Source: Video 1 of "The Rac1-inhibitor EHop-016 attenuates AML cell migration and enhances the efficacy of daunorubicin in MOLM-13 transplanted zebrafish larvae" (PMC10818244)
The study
The authors test EHop-016, alone and with daunorubicin, on human MOLM-13 leukemia cells in culture and in zebrafish larvae.

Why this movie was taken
It belongs to the drug safety tests done before the efficacy studies. Larvae (the paper states the Casper line) were dechorionated at two days post fertilization and kept one per well in E3 medium with or without EHop-016. They were sedated and filmed under a microscope to look at blood flow. Greyscale, with no fluorescent marker described. Upper panel: a larva labelled "Normal blood flow" (apparently the untreated one); lower panel: a larva labelled "50 µM EHop-016", probably after 24 h in the drug, as in the matching figure. The printed clock runs from 0.20 to 4.00 s over 20 frames, about 0.2 s apart. No scale is given. The picture is slanted and wrapped across a diagonal seam, probably a file fault, so labels are split.

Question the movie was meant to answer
Is blood movement visible in the vessels of each larva, where, and does it differ between the two panels?

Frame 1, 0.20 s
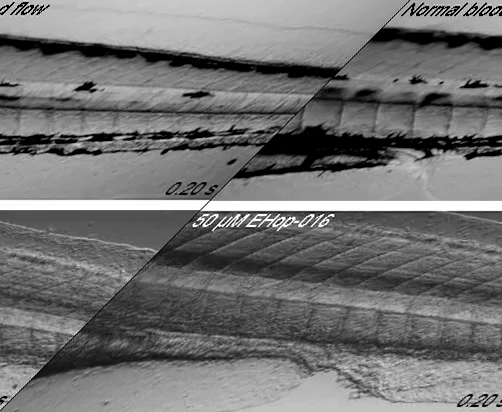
These are two zebrafish larvae seen from the side, in which beating hearts normally drive a simple circulation. The dorsal aorta, beneath the notochord, carries red cells tailward; the cardinal and caudal veins below return them, and intersegmental vessels link the two between muscle blocks. Without a fluorescent label, moving red cells would show as shifting grain inside these channels. EHop-016 blocks Rac activation by Vav exchange factors. In other work, Rac1 supports actin remodelling, endothelial migration and junctions, so the safety question is whether a high dose compromises the heart or vessels enough to slow or stop flow.

Both larvae keep an organized trunk and tail, with muscle segments on either side of a continuous axial band. Allowing for the slanted picture, the transverse lines below this band are the ventral arms of chevron-shaped segment borders, which intersegmental vessels normally follow. In the untreated larva, the aorta should run just below the notochord, and the granular channel between the ventral melanophore rows of the tail probably holds the caudal vein. The treated larva lacks this pigment, as expected for Casper, so the pair differs in pigmentation, and perhaps genetic background, as well as drug. Its ventral tissue looks coarse and grainy, but that alone does not show damage or stalled blood. One frame cannot establish flow in either larva; displacement of the grain will be the test.

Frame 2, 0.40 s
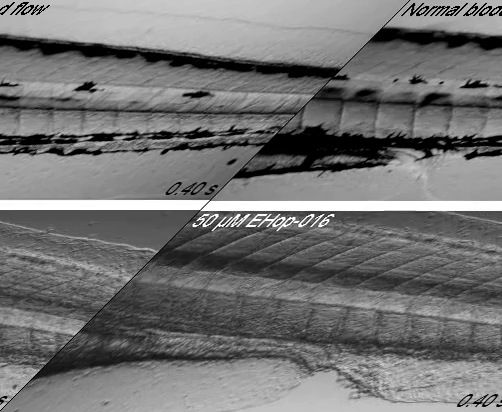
The untreated larva moves blood through both of its axial vessels. Over this fifth of a second, contrast is reshuffled in two narrow channels, one just beneath the notochord, where the dorsal aorta runs, and one along the ventral body, where the cardinal vein continues into the caudal vein between the melanophore rows. The change there is several times that in the neighbouring muscle, while pigment and segment borders hold still, so passing red cells explain it better than flicker or a body twitch. No cell or direction can be followed across a single step.

The treated larva's red cells also move, but far less. In an axial vessel band of the lower trunk, above the gut, the grain shifts tailward together by only about one thirtieth of a muscle segment and stays recognizable. I find no comparable change in the tail behind the vent.

Sampling matters here. In other work, larval hearts beat about 140 to 180 times per minute [PMC7554775], so one interval spans about half a beat, and fast red cells could travel many cell lengths between frames. A slow or stalled column should be easier to recognize.

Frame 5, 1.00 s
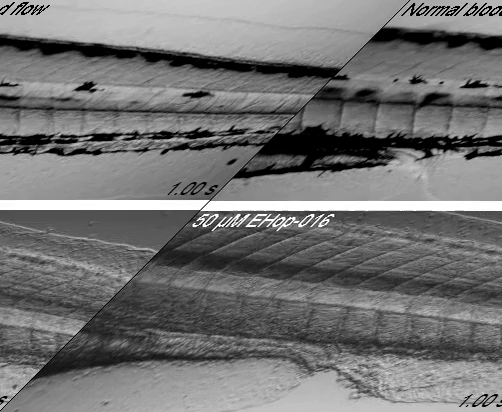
The untreated larva keeps circulating blood. Over these 0.6 s the contents of its aorta and of its cardinal and caudal veins are largely replaced at every time point, while melanophores and muscle-segment borders stay fixed. In the caudal vein the best match between successive patterns lies headward at each step, usually by roughly half a muscle segment or more, which is the expected return toward the heart. Arterial cells change too completely between frames for a direction to be read. Fainter changes along several intersegmental vessels of the tail suggest that red cells pass there as well.

The treated larva does something different. The red cells in its trunk's axial vessels shift headward, tailward and headward again by less than a tenth of a segment each time, and the same grain pattern reappears instead of being replaced. The cells therefore seem to sway in place without making headway, as they would if pressure pulses reached a column that cannot move on. The band of moving cells ends close to the level of the vent, and the tail vessels beyond it show no movement I can detect. This implies a failure of net flow in this larva, though one animal cannot show that the drug caused it.

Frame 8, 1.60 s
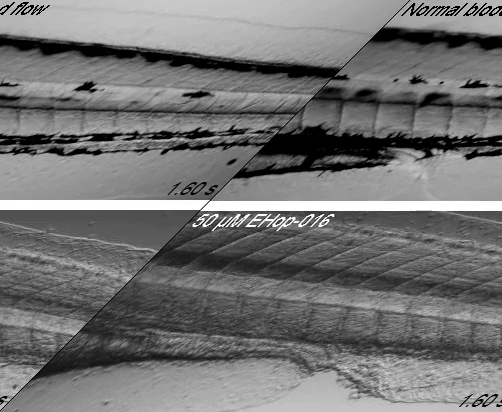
Circulation continues in the untreated larva. The aorta below the notochord and the veins on either side of the vent again exchange their contents at every time point, and the caudal vein's pattern shifts mainly headward. Sustained renewal over 1.4 s, roughly three to four beats at the usual heart rate, fits steady circulation better than one pulse. The segment borders themselves stay still; red cells in the intersegmental vessels that follow them show only as faint, scattered changes.

The treated larva's trunk column sways again. It pauses from 1.00 to 1.20 s, jumps tailward by about a seventh of a segment by 1.40 s, then returns, and its grain at 1.60 s closely repeats that at 1.20 s. These are therefore largely the same red cells going back and forth. The upper and lower parts of the vessel band move in the same direction, so I see no opposed arterial and venous streams. The surrounding muscle does not move, which excludes a body tremor. A weakly pumping heart, leaking valves or a blocked path ahead could each give a pulse without net flow. The tail remains without detectable movement, whether its vessels are empty or packed with stationary cells.

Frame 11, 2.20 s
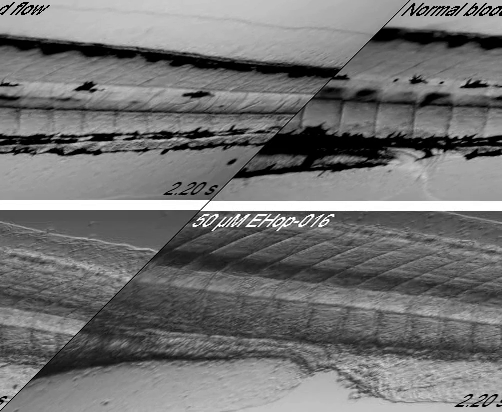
The untreated larva keeps blood moving through its trunk and tail. The aorta and the caudal vein again carry a different pattern at each time point, with changes several times those in muscle, and the venous pattern shifts headward in two of the three steps.

The treated larva's red cells rock tailward, headward and slightly tailward again, and end within a small fraction of a segment of where they stood at 0.20 s, with much of the same grain. Over 2 s they have gone nowhere. The vessel band that contains them lies in the lower trunk above the gut, and fainter changes rise from it along three intersegmental vessels, so pulses reach these branches too. The coarse ventral grain is separate: it probably belongs to the gut region ahead of the vent and to the fin fold behind it, and its stillness says little about circulation. Behind the vent the axial vessels show no movement above background, although the neighbouring muscle is sharp enough to show its segment borders. Blood therefore probably fails to enter the tail, but stationary cells packed there cannot be excluded.

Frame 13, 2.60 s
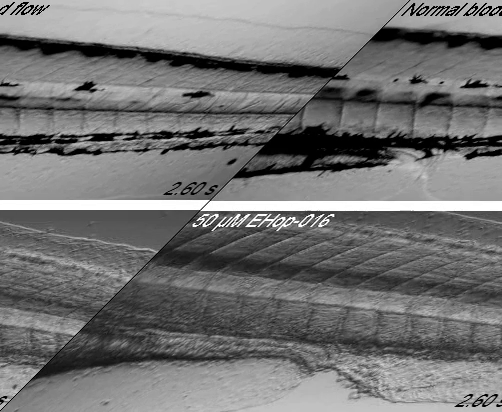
The untreated larva continues to circulate blood. Muscle texture sharpens a little across the whole picture at 2.60 s, but the changes within the aorta and caudal vein are still several times larger, and the venous pattern shifts headward in both steps. Flow there is therefore shown by the vessels themselves and not only by the panel's label.

The treated larva's trunk column creeps tailward by 2.40 s, then swings headward by about a tenth of a segment at 2.60 s. Its grain returns to the arrangement it had at 1.60 s, so the same cells remain in the same stretch of vessel a full second later. Slow drift would have carried them away, and a fully arrested heart would probably have left them still. Repeated return suggests that a heartbeat still pushes on the column without moving blood forward.

The transverse lines stay fixed in both larvae. Allowing for the slanted picture, they are the ventral arms of chevron-shaped segment borders, so their visibility does not establish perfusion.

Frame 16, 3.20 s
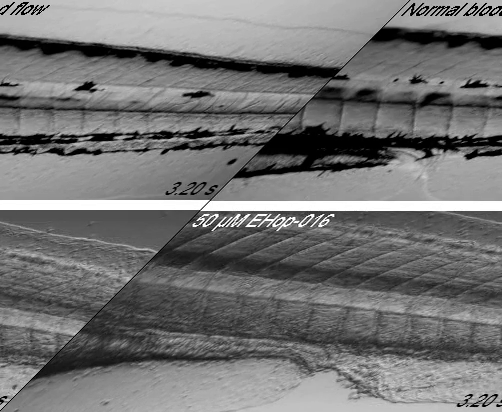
Neither larva changes its circulatory state over this interval, but the two states differ. In the untreated larva, red cells keep renewing the pattern in the aorta and in the veins ahead of and behind the vent, and the caudal vein's contents shift headward at each step. In the treated larva, the trunk column jumps tailward by about a seventh of a segment, swings back and by 3.20 s has returned to where it stood at 2.60 s, with recognizably the same grain. No movement extends into the tail.

The heart lies outside the field, so vessel contents are the only readout here. A pulse that reaches the trunk makes complete cardiac arrest unlikely, but does not separate a weak or leaky pump from vessels that are narrowed, clogged or leaking farther along. Inhibiting Rac could plausibly disturb either side. In other work, mouse hearts lacking Rac1 in cardiac muscle develop a poorly compacted ventricle [PMC8001666], although a drug given after the heart has formed need not do the same. The stable trunk suggests only that the tissue is not collapsing within these seconds; it does not establish safety.

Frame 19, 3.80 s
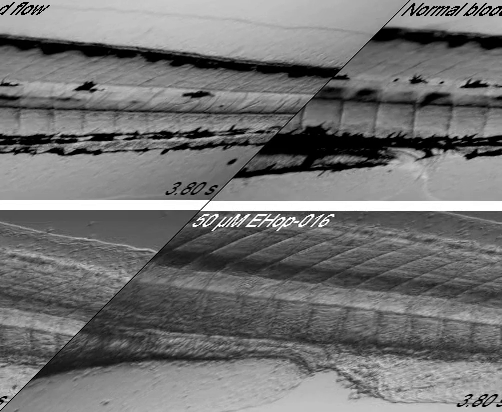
The untreated larva's circulation and the treated larva's sway both continue through this 0.6 s. In the untreated larva, the aorta and the caudal vein keep changing their contents far more than the muscle around them. In the treated larva, the trunk's red cells swing tailward, headward and tailward again by about an eighth to a sixth of a segment each time. After 3.6 s their average place is almost unchanged and part of the original grain can still be recognized, whereas the untreated vein's pattern is lost from one time point to the next.

The sway recurs about two or three times per second; sampling at 0.2 s cannot tell these rates apart. Either lies near the usual larval heart rate, which supports a beating heart as its source. The treated trunk's intact segments do not contradict failed flow, because zebrafish embryos can survive several days without circulation [PMC7554775]. The comparison therefore shows net flow in the untreated larva and rhythmic movement without net flow in the treated trunk. It cannot by itself show that EHop-016 caused the difference.

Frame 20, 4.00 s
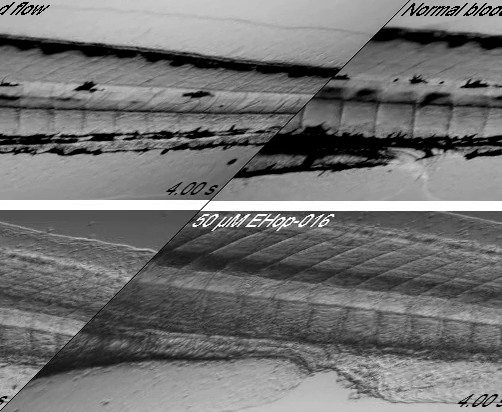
Neither larva changes its circulatory state in this final 0.2 s, about half a heartbeat. In the untreated larva, the aorta and caudal vein again exchange their contents, while the transverse segment borders below the notochord stay in place and no more distinct than before, so nothing there reports a pulse of blood. This last step is too short to give a direction by itself.

The treated larva's trunk column swings headward by less than a tenth of a segment and ends close to its starting place. Across the 3.8 s its red cells have rocked over about a sixth of a segment without travelling on, and no movement has appeared behind the vent. The drug may have weakened the heart's output or raised resistance beyond the trunk, for example through narrowed or clogged vessels. With one larva per condition, differing pigmentation and no view of the heart, the movie shows that this larva's circulation is severely impaired but does not establish why.

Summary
A zebrafish larva's heart drives red cells tailward in the dorsal aorta. They return through caudal and cardinal veins, with intersegmental vessels linking the two between muscle blocks. In these unlabelled larvae, only moving contrast inside vessels reports this circulation.

From 0.20 to 4.00 s both sedated larvae held still, with muscle-segment borders fixed. In the untreated larva, red cells renewed the contrast at every step in the aorta below the notochord and in the cardinal and caudal veins, several times more than the muscle changed. The caudal vein's pattern moved mainly headward; the aorta's was too fast or too crowded to give a direction. In the treated larva, red cells moved only in the axial vessels of the trunk, with fainter change in three intersegmental branches. They rocked to and fro over about a sixth of a muscle segment, two or three times per second, and the same grain kept returning. No movement was detected behind the vent.

The rhythm suggests that the heart still beat, without driving net flow. Weak or regurgitant pumping, blocked or collapsed vessels, or lost blood volume could each explain this. EHop-016, which blocks Rac activation, could plausibly act on heart or endothelium, but the movie does not report the cause.

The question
Yes, blood movement is visible in both larvae, and it differs. The untreated larva shows sustained flow in the aorta and the main veins of trunk and tail throughout, with headward return in the caudal vein (clearest from 0.40 to 1.00 s and 2.20 to 3.20 s), and faint movement in several tail intersegmental vessels. The treated larva shows to-and-fro movement in the trunk without net progress (compare 1.20, 1.60, 2.60 and 3.20 s, when the grain returns to the same place), ending near the vent. Its tail shows no detectable flow; empty vessels and stationary cells cannot be told apart. Sampling at 0.2 s, one larva per condition and unequal pigmentation limit what can be attributed to the drug.

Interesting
1. The untreated larva has heavy melanophore stripes, whereas the treated larva has no evident melanophores. Casper fish lack melanophores, so the larvae probably differ in genotype; a drug effect on pigment is less likely, because melanophores are normally established before such a treatment would begin. I am sure of the difference but not its cause. Genotyping, and treating siblings of one line, would test it.

2. The treated larva's ventral fin fold looks coarse, with a ragged margin just behind the vent. Rac-dependent epithelial junctions or actin could be disturbed, but handling, dechorionation or focus could look similar. My confidence in a drug effect is low. Blinded scoring across doses, with junction and actin staining, would test it.

3. The treated larva's red cells pulse rhythmically but do not advance, and the moving column ends near the vent. I am confident of the sway and of its lack of progress, and unsure whether the fault lies in the heart, its valves or the vessels ahead. Orderly muscle does not exclude such failure, because zebrafish embryos can survive several days without circulation [PMC7554775]. Fast imaging of the heart together with labelled red cells and endothelium, then drug washout in siblings, would locate the fault and test its reversibility.

